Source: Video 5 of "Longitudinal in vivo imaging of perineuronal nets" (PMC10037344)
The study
The authors label perineuronal nets (PNNs), extracellular matrix structures that enwrap some neurons, in the living mouse cortex by injecting fluorescent Wisteria floribunda agglutinin (WFA), a lectin, and image them by two-photon microscopy through a cranial window.

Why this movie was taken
To combine PNN labelling with activity imaging. PV-Cre mice were injected in the barrel cortex with a Cre-dependent virus, so that parvalbumin-positive (PV+) interneurons express the calcium sensor GCaMP7f (grey, brighter when calcium rises), and with WFA-Alexa594 (magenta, marks PNNs). Calcium imaging was done in awake, head-fixed mice on a treadmill, 200 to 400 µm below the surface; air puffs to or away from the whiskers were used in these experiments, but whether or when they occur in this clip is not stated. Single panel, both channels overlaid. Every 30 frames were averaged, so each frame is probably about 1 s if recorded at 30 Hz (rate given for another recording); no clock is printed. Whether magenta was recorded simultaneously is not stated. Scale bar 20 µm.

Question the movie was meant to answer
Can calcium signals be followed in individual PV+ cells with and without a labelled PNN, and how do they behave over time?

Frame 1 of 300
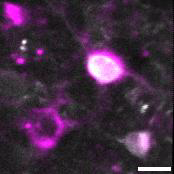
Fast-spiking PV+ interneurons in the barrel cortex inhibit their neighbours and sharpen the timing of whisker responses. Many wear a perineuronal net, a lattice of chondroitin sulfate proteoglycans and hyaluronan around the soma and proximal dendrites. Other work suggests that nets stabilise synapses and influence membrane properties and plasticity. Here WFA marks the net's sugars, while GCaMP7f brightens as spiking and synaptic input raise cytosolic calcium. The experiment asks whether that activity can be followed in individual cells alongside their nets.

At the start, the central neuron has strong GCaMP7f signal inside a thick WFA coat that continues onto a proximal process. Its slightly dimmer interior probably reflects a nucleus that largely excludes the sensor. High brightness could mean elevated calcium or simply abundant sensor; one frame cannot separate them. The neuron near the scale bar is fainter. It lacks a WFA shell: only a diffuse WFA patch lies within one half of the cell, where its GCaMP7f is also strongest. It may therefore be net-free, with some signal leaking between channels, or have a weak net cut obliquely by the focal plane. A third cell, below and to the left, has a clear WFA ring around a dark soma: it may be PV-negative, uninfected or too dim to detect. Small bright GCaMP-channel spots could be neurites or autofluorescent granules. Only changes over time will reveal activity.

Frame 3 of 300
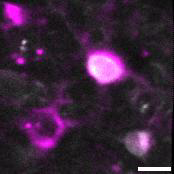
Calcium is probably falling in the central PV+ neuron as a bout of firing that began before the clip subsides. GCaMP7f dims stepwise over about 2 s, most clearly across the interior. As spiking slows, pumps and exchangers clear calcium and the sensor releases it. PV cells also contain parvalbumin, a buffer that shapes this decay. So at least part of the earlier brightness was probably activity rather than abundant sensor alone.

The decline is shared: the neuron near the scale bar dims slightly, its thin process fades, and the small bright spots and surrounding neuropil weaken too. This makes neurites or boutons more likely than autofluorescent granules, and could reflect a common drop in drive, such as a change in arousal or movement. A small focal shift or early bleaching could also contribute. The WFA signal stays constant, but it may be a fixed reference image laid over the activity recording, so it cannot rule out a shift in depth or show how the matrix behaves. The lower-left net still surrounds a dark soma.

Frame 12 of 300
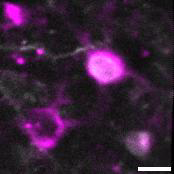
Calcium signals now rise in individual neurites while the central soma keeps declining. First a straight process above the lower-left net brightens within about a second, holds for about 2 s and fades by frame 10; the scale-bar soma rises slightly with it, at frame 7, and falls again. Then a different thin, winding process lights up from the far left to the upper edge of the central neuron's net. Because they peak at separate times, they probably belong to different PV+ cells or branches, each carrying its own burst of spikes or local synaptic input; thin neurites have little volume, so modest calcium entry changes their concentration quickly.

The winding process needs caution. It appears at frame 11, just as a blank strip opens along the field edge, so the brain has moved, and another diagonal process appears below the lower-left net with it. Movement of a few micrometres in depth can make fine boutons look brighter or dimmer without any calcium change [PMC7318612]. The process may have come into focus, become active with the animal's movement, or both. The central soma dims as it appears, so a neurite from another cell fits at least as well as the central cell's dendrite. Fluctuations are not simply shared, weakening the earlier idea of one common drop in drive.

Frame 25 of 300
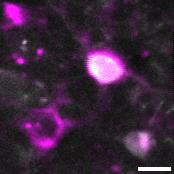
The central net-bearing PV+ neuron has entered a new period of elevated calcium, probably a sustained bout of spiking. Its GCaMP7f signal stays low for about 4 s, rises between frames 16 and 19, then remains high through frame 25. A plateau this long suggests repeated firing rather than one brief burst, although parvalbumin buffering and slow sensor unbinding would prolong it. Whisker input, locomotion or arousal could supply the drive, but none is identified here. This recovery makes bleaching an unlikely cause of the earlier dimming.

The winding neurite fades within about 2 s and does not relight with the soma. That favours another cell's process over the central cell's dendrite, or a neurite that has simply left the focal plane. Two puncta to the central neuron's upper left brighten unevenly over the same seconds, perhaps as boutons sharing its drive or belonging to its axon. The neuron near the scale bar stays dim through the central cell's rise and brightens only modestly at frame 25, so the two somata do not respond together at first.

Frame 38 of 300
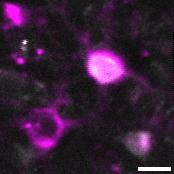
Calcium in the central PV+ neuron eases down in steps, so its firing is probably tapering rather than stopping abruptly. GCaMP7f loses most of what it will lose between frames 25 and 29, holds level for about 5 s, then slips further by frame 38, where it is still well above the low of frame 13. Clearance in these cells, even with parvalbumin buffering and sensor kinetics, would usually take a few seconds at most, so some spiking probably continues.

Smaller compartments act on their own schedules. A short neurite segment below the central cell lights at frame 26 and has faded by frame 28. A spot on the far side of the scale-bar neuron from its taper appears at frame 27, peaks at frame 29 and fades over the next 5 s or so, with a dim bridge between it and the soma. That soma brightens modestly around frames 26 to 28 and then falls back, so a weak somatic response may accompany the spot. These may be dendritic segments or boutons of PV+ cells, although brief movement in depth could contribute.

The paired puncta dip at frames 26 and 27, then brighten sharply and stay bright as the central soma dims, which weakens my earlier suggestion that they belong to its axon or share its drive.

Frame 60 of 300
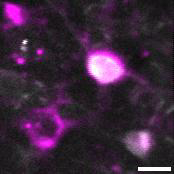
The central net-bearing PV+ neuron probably passes from tapering activity through a quiet trough into new firing. Its GCaMP7f drifts down to its lowest level so far near frame 46, climbs past its frame 38 level by about frame 50, dips at frame 56 and rises higher still at frames 58 to 60. This uneven climb fits separate bursts of spikes whose calcium adds up. The brightest cytoplasm lies on one side, probably because the sensor-poor nucleus is off-centre.

A thin process extending up and left from this cell's WFA-bearing proximal stretch is distinct at frames 49 and 53 as the soma recovers. It is a good candidate for its own dendrite, since spikes can carry calcium into proximal dendrites.

The scale-bar neuron brightens briefly near frame 42 while the central cell is falling, then again at frame 60 together with it and with neurites along the right edge, so drive is shared only some of the time. Cell edges look jagged at frame 60, so brain movement may contribute; if the mouse was moving, locomotion or arousal could be the cause. The paired puncta stay bright through the central cell's trough.

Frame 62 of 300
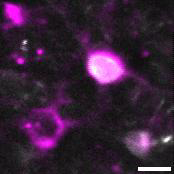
The small neurite compartment beside the scale-bar neuron that lit at frame 29 lights again, probably as calcium enters a dendritic segment or axonal swelling. Only a faint trace is visible there at frames 60 and 61; by frame 62, within about 1 s, it holds an intense GCaMP7f spot, and the same dim bridge reaches toward the soma's near edge. Repetition in the same place and shape means this is one lasting structure. The bridge makes this cell's own dendrite a candidate. The soma dims slightly rather than brightening with it, so the signal would then be local: in fast-spiking cells, calcium-permeable AMPA receptors can let synaptic input raise calcium in small, confined dendritic stretches [PMC6297674]. An axon from another PV+ cell passing against this soma fits too, as does a bright process moving into focus, since bridge and spot appear together.

The central soma dims slightly but stays fairly bright, while the neurites higher along the right edge weaken. The modest shared rise at frame 60 has therefore not built into a common, sustained response.

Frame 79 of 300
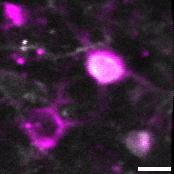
The central net-bearing PV+ neuron fires unevenly, probably in two or three short bouts rather than one sustained one. Its GCaMP7f drops by frame 64, climbs to a second high at frame 69, sinks again around frames 73 to 75 and partly recovers by frames 78 and 79.

Fine neurites switch on and off around it. The spot beside the scale-bar neuron is nearly gone by frame 65 and its bridge to the soma fades too; that soma barely changes, so the event stayed local or the process left focus. A second spot appears against the lower-left net at frame 68 and is gone by frame 71, coinciding with the central cell's second high. It could be a PV+ bouton contacting that enwrapped cell, whose own soma stays dark.

At frame 79 the winding neurite from frame 12 lights again along the same path, past the central net's upper edge. A blank strip opens along the field edge at frames 78 and 79, as it did when the neurite first appeared, so its appearance goes with brain movement: it has come into focus, or it is active when the mouse moves. It meets the lower of the paired puncta, but both were bright at frame 76 without it, so a link is uncertain.

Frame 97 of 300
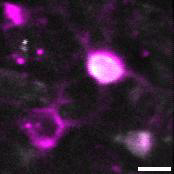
The central net-bearing PV+ neuron fires what is probably its strongest burst so far. Its GCaMP7f falls to a low near frame 81, edges up by frame 88, then climbs steeply to a peak at frames 93 and 94, about twice the low, and falls back substantially by frame 97. The brightest signal again fills the cytoplasm around a paler, probably nuclear, interior. A blank strip at frame 89 shows the brain moving just as the climb begins. In visual cortex, locomotion strongly activates PV cells [PMC5030095], so running or arousal could have supplied the drive, but no behaviour is reported here.

The thin process running up and left through the WFA-bearing proximal stretch appears with this peak and is gone by frame 97, and the process leaving the opposite side of the soma brightens too. This pairing with the soma strengthens the case for its own dendrites, probably filled by back-propagating spikes. The winding neurite, by contrast, fades by about frame 82 and stays dark through the burst, further supporting a different cell.

The scale-bar soma also rises, more modestly, with a maximum at frame 93, and neurites along the right edge brighten, so some drive is probably shared. At frame 97 a dim spot appears at the tip of the scale-bar neuron's taper, on the opposite side from the compartment that lit at frame 62.

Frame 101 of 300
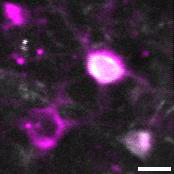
A calcium rise now spreads across several PV+ elements, probably because they share an increase in excitatory drive. From frame 98, two thin neurites to the upper right of the scale-bar neuron gradually emerge. By frame 101 they are distinct, both large somata have brightened, and patches of neuropil above the lower-left net are brighter too. This is the scale-bar neuron's clearest somatic rise since the start of the clip, suggesting spiking; the central cell's cytoplasm brightens around its paler interior as firing probably picks up again. Arousal, locomotion or whisker input could recruit them together, but jagged cell edges at frame 101 mean tissue motion may contribute.

The spot at the tip of the scale-bar neuron's taper is gone by frame 98 and does not return as that soma brightens, though the short taper itself does brighten. The spot therefore does not simply follow somatic firing, which fits a local dendritic event or another cell's axon. One upper-right neurite points toward this soma, but no continuous connection is visible.

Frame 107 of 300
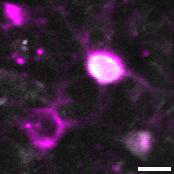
The shared calcium rise comes apart: the scale-bar neuron probably stops its brief burst while the central net-bearing PV+ neuron keeps firing. The scale-bar soma peaks at frame 102, then GCaMP7f falls over about 5 s, roughly half of it within the first second, with its short taper fading too. That pace suits calcium clearance slowed by parvalbumin, perhaps with a few trailing spikes. Neuropil above the lower-left net also weakens, while the central soma stays bright. If the two cells did share a drive, the central cell probably receives or sustains more of it.

The central cell's thin upper-left process reappears from about frame 102, clearest at frame 104, again while its soma is bright, which further supports a dendrite carrying spike-evoked calcium.

The neurites upper right of the scale-bar neuron flicker, still visible at frame 106 when its soma has already dimmed, so they may belong to other cells. A spot appears at the far left at frame 107, too new to interpret.

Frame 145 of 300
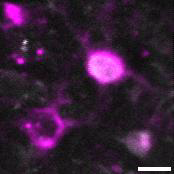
The central net-bearing PV+ neuron drops out of its burst within about 6 s and settles at a low calcium level, probably because firing has slowed. GCaMP7f falls clearly by frame 113, then changes little through frame 145, close to the lows of frames 13 and 46. The scale-bar soma also slides, to its dimmest level so far near frame 130, so this is a shared quiet spell in both cells. The central cell's thin upper-left process is lost as its soma dims, again matching a dendrite of this cell.

Neurites do not fall silent with the somata. A cluster above the lower-left net flares at frames 108 to 111. The scale-bar neuron's taper brightens at frames 116 to 119 and again at 123 to 125 while its soma stays dim, as local dendritic input would. Spots light on the lower-left net's upper-right flank between frames 115 and 121; they could be PV+ boutons on that enwrapped cell, since PV basket cells commonly target somata, but no contact is resolved.

The winding neurite returns at frames 114 to 115 and 118 to 119, around another blank-edge displacement, so brain movement again accompanies it. The paired puncta dim at frames 113 and 139 and recover without the central soma following, further separating them from that cell.

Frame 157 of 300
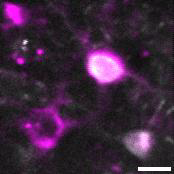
Excitatory drive probably rises again across several PV+ elements, which respond in the same order as before frame 101: fine neurites first, the scale-bar soma last. From about frame 151, two neurites upper right of that neuron emerge and strengthen. The central net-bearing cell climbs out of its plateau by frame 153 and is brighter still at frame 157, with cytoplasm outlining its probably nuclear interior. The scale-bar soma stays flat through frame 155, then brightens sharply by frame 157, its clearest rise since frame 102, suggesting a spike burst.

One neurite now extends, faintly, almost to the top of this soma, making its own dendrite more plausible than I allowed at frame 107. Synaptic calcium entry could then precede somatic firing, but a neighbour's process recruited earlier fits too.

The central cell's upper-left process is faintly visible again. The paired puncta weaken and smear around frames 153 to 155, so tissue motion may contribute. The lower-left enwrapped soma stays dark.

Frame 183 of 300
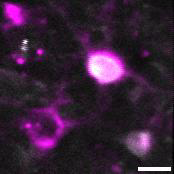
Both large PV+ neurons keep firing through this interval, probably in several bouts that partly coincide. The scale-bar soma holds its first rise until about frame 159, dims by frame 161, then brightens again near frames 168, 174 and 178. Central GCaMP7f eases between frames 160 and 164, then rises to highs at the same times, near frames 168, 174 and 178, and is still fairly high at frame 183. Repeated coincident rises suggest drive reaching both cells. Yet their sizes do not match: the central cell is brightest at frame 174, the scale-bar cell at frames 159 and 178, so each also follows its own inputs or excitability. The central cell's upper-left process is visible during the high phase and fades by frame 183, again fitting its own dendrite.

The neurites above the scale-bar neuron are distinct at frame 170 despite its dimmer soma, then brighten with it near frame 178. That fits subthreshold dendritic input, but also another cell's process.

The segment below the central cell that flashed at frame 26 lights again at frames 174 and 175, at the central peak, perhaps a local neurite event recruited by the same drive. Neuropil and neurites are weaker at frame 183, but jagged edges suggest motion contributes.

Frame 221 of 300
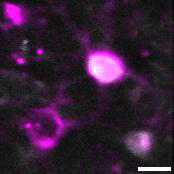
The two PV+ somata rise out of a shared low but reach their highs at different times, while several small compartments relight. The central net-bearing cell dims by frame 189 and climbs unevenly to a peak near frame 203, with its upper-left process faintly visible, then partly recovers at frames 212 to 216. The scale-bar soma makes a modest rise near frame 202, then larger ones at frames 208 and 217, so its strongest activity, probably spiking, follows the central peak.

During the central dip, at frames 185 to 188, the winding neurite shows once more with a wide blank edge, again tying it to brain movement.

The segment between the two cells, lit at frames 26 and 174, flashes at frames 198, 201, 204 and 208, first appearing before the central peak. The bridged spot beside the scale-bar neuron, seen at frames 29 and 62, returns at frames 205 to 208. The straight process above the lower-left net, first seen at frame 6, lights at frames 203 and 206, and the flank spot on that net at frames 207 and 208. Familiar compartments lighting within a few seconds suggests PV+ neurites recruited together, although a brief focus change would also reveal them together. The flank spot may be a bouton on the enwrapped cell, whose soma stays dark. The paired puncta are weaker near the central cell's peak, again separating them from it.

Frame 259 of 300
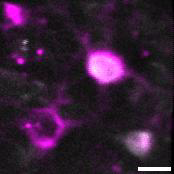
The scale-bar neuron probably fires two separate bursts, each while the central net-bearing cell is comparatively quiet. Its GCaMP7f jumps at frame 232, sinks to a low by about frame 247 and jumps again at frame 258. The central soma is bright from frame 223, with its upper-left process visible, peaks at frame 229 and has already dropped by frame 232; it peaks again at frame 244, falls by frame 250 and is still low at frame 258. The two cells are therefore largely out of step here, so neither rise is simply shared drive.

At frames 224 to 229 a spot that was bright at the very start of the clip relights, and the segment between the two cells joins it at frames 226 and 227. Both fade before the scale-bar soma rises, suggesting a local dendritic event or PV+ boutons. At frame 232 a long, thin process lights for about 1 s, running between the lower-left net and the central cell, perhaps a passing axon or dendrite.

The taper tip brightens at frame 256, before the second somatic rise. A blank edge and sheared soma at frame 258 mean motion may exaggerate that rise, and may explain why the neurites above the soma, visible at frame 256, are nearly absent at frame 259. The paired puncta brighten around frames 228 to 246 independently of the central soma.

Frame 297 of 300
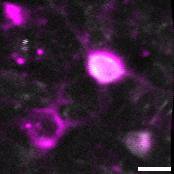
The central net-bearing PV+ neuron probably fires two more bouts as the scale-bar neuron's activity runs down. Central GCaMP7f rises from frame 262 to a peak near frame 270, falls to a low by about frame 278, recovers to a second, smaller high at frame 289, then drops at frame 290 to a moderate level that changes little through frame 297. The scale-bar soma stays raised until about frame 264, fades and remains mostly dim afterwards, so the two cells again follow largely separate courses.

The bridged compartment beside the scale-bar neuron lights for the fourth time, at frames 265 to 269 with its strongest signal at frame 268, while that soma is dimming. The same spot and bridge have now appeared together at frames 29, 62, 206 and 268 without a strong somatic response. This favours a fixed neurite with its own calcium events, either a dendrite of this cell or a passing PV+ axon, unless depth shifts reveal it each time. At frame 284 a weaker spot lights at the tip of the taper on the opposite side.

At frames 289 to 291 the widest blank edge of the clip accompanies faint segments of the winding neurite, while the neurites above the scale-bar soma nearly vanish; they return by frame 297. Displacement therefore changes which fine processes are visible. The lower-left enwrapped soma stays dark, so its activity remains unreadable.

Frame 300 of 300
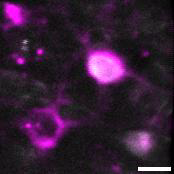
The central net-bearing PV+ neuron ends the clip at a moderate calcium level, drifting slightly down. Its GCaMP7f falls by about a tenth from frame 297 to frame 300, too small a change to mark the end of a bout. The scale-bar soma shows no clear transient. The neurites above it weaken at frame 298, return at 299 and weaken again at 300. Brief calcium entry could do this, but fine detail softens and a blank edge widens at frame 300, so brain movement fits too, and their comings and goings are weak evidence for activity.

Over the clip, calcium can be followed in two neighbouring PV+ cells that sometimes rise together and often diverge. The central cell has a clear net and the scale-bar neuron has no WFA shell, so they may be the net-bearing and net-free pair. One cell of each kind, with brain movement and perhaps unequal sensor levels, cannot show whether nets alter activity. Because the WFA signal is probably a fixed reference image, the clip does not show how the matrix behaves over time.

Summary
PV+ interneurons deliver fast inhibition in barrel cortex. Their GCaMP7f signal reports calcium entering with spikes and synaptic input, while WFA marks the surrounding matrix. Over about 300 s, if frames last about 1 s, the central net-bearing neuron alternates between raised and lower calcium. It dims over the first seconds, recovers by frame 25, reaches lows near frames 13 and 46, and peaks near frames 93–94, 174, 203, 229 and 270, with a quiet plateau from frame 113 to 150. These slow swings probably reflect changing firing rates, smoothed by parvalbumin buffering, sensor kinetics and frame averaging.

The scale-bar neuron shows shorter rises, clearest near frames 102, 157–159, 168, 178, 217, 232 and 258. Overall the two cells are moderately correlated (r about 0.56), sharing the quiet plateau and several rises, as near frames 93, 102, 168 and 178; near frames 232 and 258 the scale-bar cell rises alone. Fine neurites often light on their own schedules, although movement in depth could contribute. The lower-left enwrapped soma stays dark. No stimulus is marked, so the cause of each rise is unknown.

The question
The movie answers this partly. Calcium can be followed in individual PV+ cells: the central cell has a clear net and its signal roughly doubles between lows and peaks, and the scale-bar neuron's fluctuations are just as readable. The cells sometimes rise together and sometimes diverge.

The comparison with net-free cells is illustrated, not tested. The authors' caption says the clip shows PV+ cells with and without nets, and the scale-bar neuron, which has a diffuse WFA patch but no shell, is the likeliest net-free one; an obliquely cut or weak net cannot be excluded. The cells also differ in brightness and perhaps sensor level. One cell of each kind could not show what nets do.

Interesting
1. Two small compartments light repeatedly in the same places: a spot bridged to the scale-bar soma (frames 29, 62, 206, 268) and a segment below the central cell (frames 26, 174, 198–208, 226). The bridged spot peaks without a strong rise in the soma. I am confident they recur, but not whether they are local dendritic events or PV+ axons. Fast volumetric imaging with sparse labelling would trace them and exclude focus changes.

2. The winding neurite's brightest appearances (frames 12, 79–80, 115–119, 186) each fall within about 3 frames of a blank-edge displacement, and similar changes appear elsewhere in the field each time. It is therefore either brought into focus by brain movement or active when the mouse moves; in visual cortex, PV cells respond strongly to locomotion [PMC5030095], and small axial shifts alone can mimic activity in fine processes [PMC7318612]. Confidence in the link is moderate. A simultaneous structural marker and treadmill record would separate these.

3. The lower-left soma wears a complete net yet stays dark, while spots flicker at its flank (frames 68, 115–121, 207). It may be PV-negative, uninfected or weakly expressing, and perhaps receives PV+ boutons. Confidence is low; PV immunostaining and synaptic markers in the same tissue would test this.

4. WFA stays fixed while the GCaMP image jitters and shows blank edges, so it is probably a reference image and says nothing about matrix stability over seconds. Video compression, which smooths colour, leaves some doubt; raw recordings of both channels would settle it.

